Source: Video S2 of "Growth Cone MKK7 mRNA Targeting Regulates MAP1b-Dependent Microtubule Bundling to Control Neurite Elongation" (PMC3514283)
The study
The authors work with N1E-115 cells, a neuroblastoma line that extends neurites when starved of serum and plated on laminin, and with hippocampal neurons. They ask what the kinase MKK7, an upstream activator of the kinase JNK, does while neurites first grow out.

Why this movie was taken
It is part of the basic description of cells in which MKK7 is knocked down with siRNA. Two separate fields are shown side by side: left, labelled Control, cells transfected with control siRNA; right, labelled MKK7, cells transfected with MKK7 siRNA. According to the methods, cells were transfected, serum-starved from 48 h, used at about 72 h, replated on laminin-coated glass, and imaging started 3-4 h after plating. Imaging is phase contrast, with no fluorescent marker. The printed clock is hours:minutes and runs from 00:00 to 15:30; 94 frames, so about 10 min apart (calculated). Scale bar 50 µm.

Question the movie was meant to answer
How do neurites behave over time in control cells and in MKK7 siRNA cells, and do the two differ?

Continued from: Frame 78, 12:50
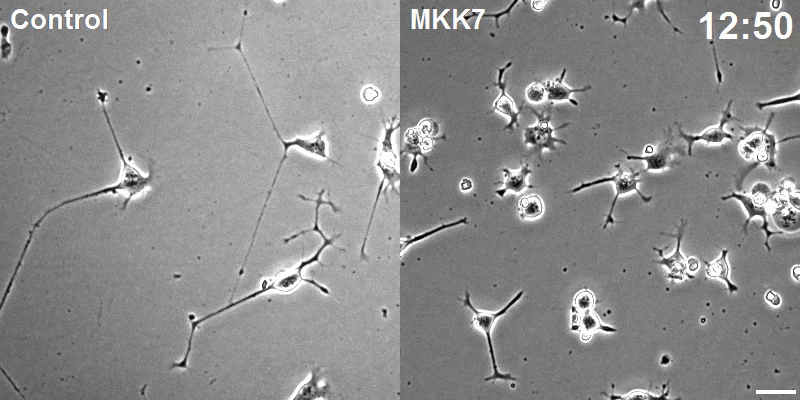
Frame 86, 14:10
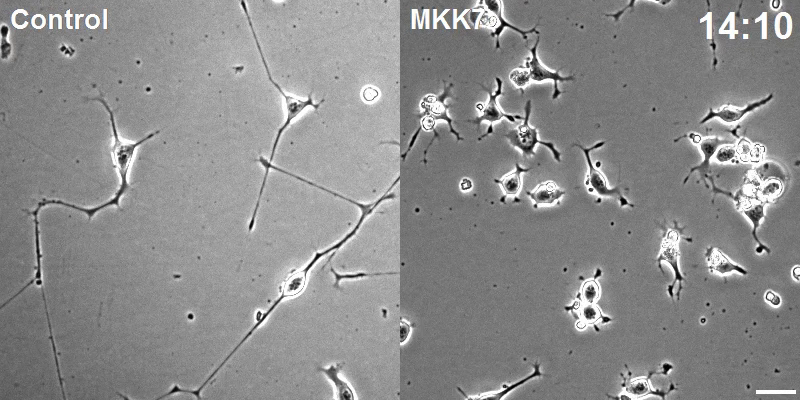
Control cells now push overall span further, and their neurites appear to meet. The lower cell spans at least 300 µm to its branch point, where an edge cell's neurite crosses close by. Its side branch, pulled outward at the base, advances at the tip and by 14:00 reaches the upper cell's lower neurite, at roughly 130 µm. The upper cell's soma moves into its own fork between 13:40 and 14:00, turning two branches into opposite neurites, although the lower one retracts about 60 µm by 13:30. The left-edge neurite bends more sharply as its fork re-enters view, suggesting an outside anchor yielded. Its upper tip holds after the debris particle it touched drifts off, so the tip probably grips the substrate itself.

Knockdown cells reach long spans but lose them abruptly. The beaded neurite from outside the field extends to about 130 µm of visible length by 13:10, is a bulb near the field edge at 13:20, and grows back to some 85 µm by 14:10. The tripolar cell becomes bipolar, spanning about 165 µm at 13:20, drops its upper process by 13:40 while migrating and its lower one, over 100 µm, to a stub by 13:50, then regrows. Knockdown neurites thus extend well, yet last less here; crowding remains a confounder.

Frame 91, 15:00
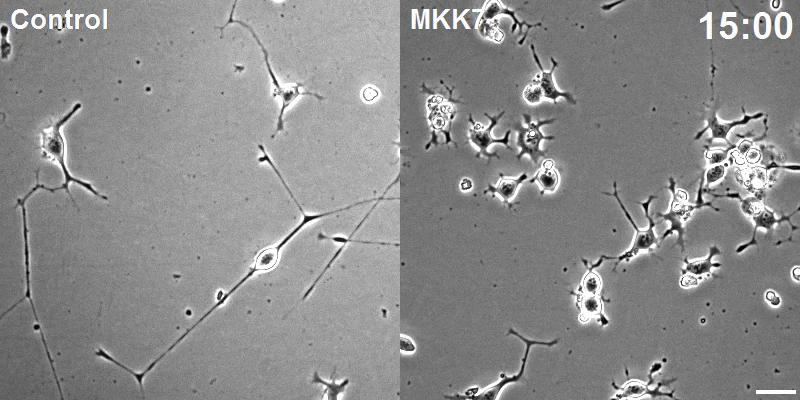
Control cells now shift whole arbors while holding their span. The lower cell's soma moves about 45 µm and both its branch points about 70 µm, yet they stay roughly 300 µm apart, so the cell is probably repositioned by tension among several anchored tips. Its side-branch tip barely moves as the fork approaches. The left-edge soma advances about 90 µm toward its bend, shortening the shaft, and extends a new process opposite.

Controls still retract: the upper cell's lower neurite loses roughly half its length by 14:20, ending its apparent contact, then curls into a short, bulbous-tipped remnant, as expected when adhesion fails and the shaft buckles.

One knockdown cell draws out a neurite to about 95 µm by 14:30, mainly by soma movement from a near-fixed tip, loses it by 14:40, then makes another by 15:00. The debris-laden cell's tail likewise lengthens, then disappears by 15:00. Two others hold length: the cell at the bottom, regrown after its collapse, keeps a forked neurite that reaches some 120 µm, and the beaded neurite extends to about 130 µm within view until it touches a neighbour. Initiation works and long neurites occur in both fields; the largest complete spans are still in controls.

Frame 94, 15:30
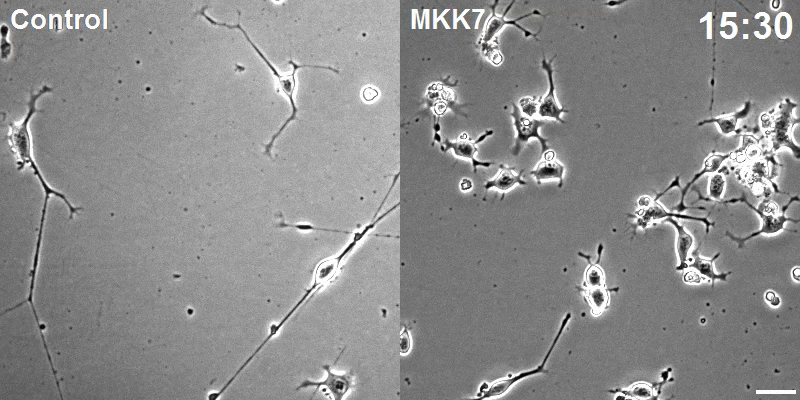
Control cells end the movie as they have behaved for hours, shifting whole arbors as anchors release. The lower cell loses its upper side branch by 15:20 and straightens. By 15:30 its lower branch is no longer seen, and the soma and shaft have jumped about 75 µm together, as expected of a cable pulled toward its remaining anchors. Its visible span is still around 300 µm. The left-edge shaft straightens as its bend releases, and the upper cell regrows its lower process from roughly 50 to 85 µm.

In the knockdown field, one neurite of about 75 µm disappears by 15:20, yet the bottom cell, the one that spanned about 165 µm before its collapse, resolves its fork into a single neurite reaching some 130 µm. The thin, beaded neurite also persists, nearly 150 µm of it within view, with its soma outside the field.

Overall, knockdown cells initiate, branch and repolarise readily, and a few grow long neurites, while the longest lasting arbors belong to a few controls. Crowding, debris and one field per condition prevent firm attribution to MKK7.

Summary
Serum-starved N1E-115 cells grip laminin through their neurite tips, and net length reflects a balance between tip growth, soma movement and contractile retraction. Actin, adhesions and microtubules presumably set this balance, but phase contrast does not show them.

Both fields already carried neurites at 00:00, and both showed abrupt losses: a process well over 100 µm long in the knockdown field was gone by 00:29, and the longest control arbor collapsed between 02:39 and 02:49. From about 04:00 to 08:30, cells in both fields repeatedly retracted, became compact and repolarised, often while migrating. From about 08:30, a few control cells built long, branched neurites, first largely by soma towing and then, around 11:00-12:20, by clear tip growth. Control spans reached roughly 300 µm and were still long at 15:30. Knockdown cells kept initiating and branching, but their neurites were mostly shorter and more transient. One cell spanned about 165 µm at 13:20, collapsed by 13:50 and carried a neurite of some 130 µm at 15:30. A beaded neurite from a soma outside the field grew to about 130 µm of visible length by 13:10, shrank to a bulb by 13:20, and showed nearly 150 µm again at 15:30.

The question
The movie answers this partly. Control and knockdown cells both extend, branch, retract and repolarise, so initiation is not visibly blocked (04:19, 07:29). Tip growth is not blocked either (11:40-13:10). The fields diverge late: some controls sustain very long neurites, while most knockdown cells remain multipolar or bipolar with short processes (11:40, 15:30), and their long neurites can be lost within 10 minutes. This suggests weaker sustained elongation rather than failed outgrowth. However, controls collapse too, at least two knockdown neurites exceed 120 µm, and the control contrast rests on about three cells. The fields also differ in crowding and debris, knockdown was not verified cell by cell, and there is one field per condition, so this movie alone cannot assign the difference to MKK7. Support comes from outside it: in the study's companion movies, other control fields also build long, thin neurites, and cells given MKK7 constructs carrying the 3'-UTR regain long ones.

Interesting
1. Long neurites behave like cables under tension. Control forks shift and bends straighten, and soma and shaft jump together by about 75 µm before 15:30. Tip adhesion may therefore limit lasting length. I am fairly confident of tension, less so of the cause. Laser cutting, traction force microscopy and labelled adhesions would test it.

2. Cells repolarise soon after collapse, in both fields, often through a compact, spiky state. This could be a reset in which several protrusions compete until one gains microtubule support. The sequence is clear; the mechanism is a guess. In other neurons JNK1 and JNK2 control MAP1B phosphorylation, and JNK inhibition makes neurites retract unless MAP1B is absent (PMC6953032), and a companion movie labels microtubules as failing to bundle in one knockdown neurite. Imaging microtubules and automated tracking of neurite lifetimes in both conditions would test whether loss of bundling precedes retraction.

3. Knockdown cells clump, and a smooth sphere swells on one collapsed cluster from 02:29, from about 20 to over 30 µm by 04:00. A control cell carries a smaller one, about 15 µm, from about 04:20. These are probably blebs on damaged cells, so damage is not specific to the knockdown; in other neuronal lines, blebbing and neurite retraction can still be reversed (PMC10329692). My confidence that MKK7 loss affects survival is low. A caspase reporter, matched density, a second siRNA and siRNA-resistant MKK7 would separate these.

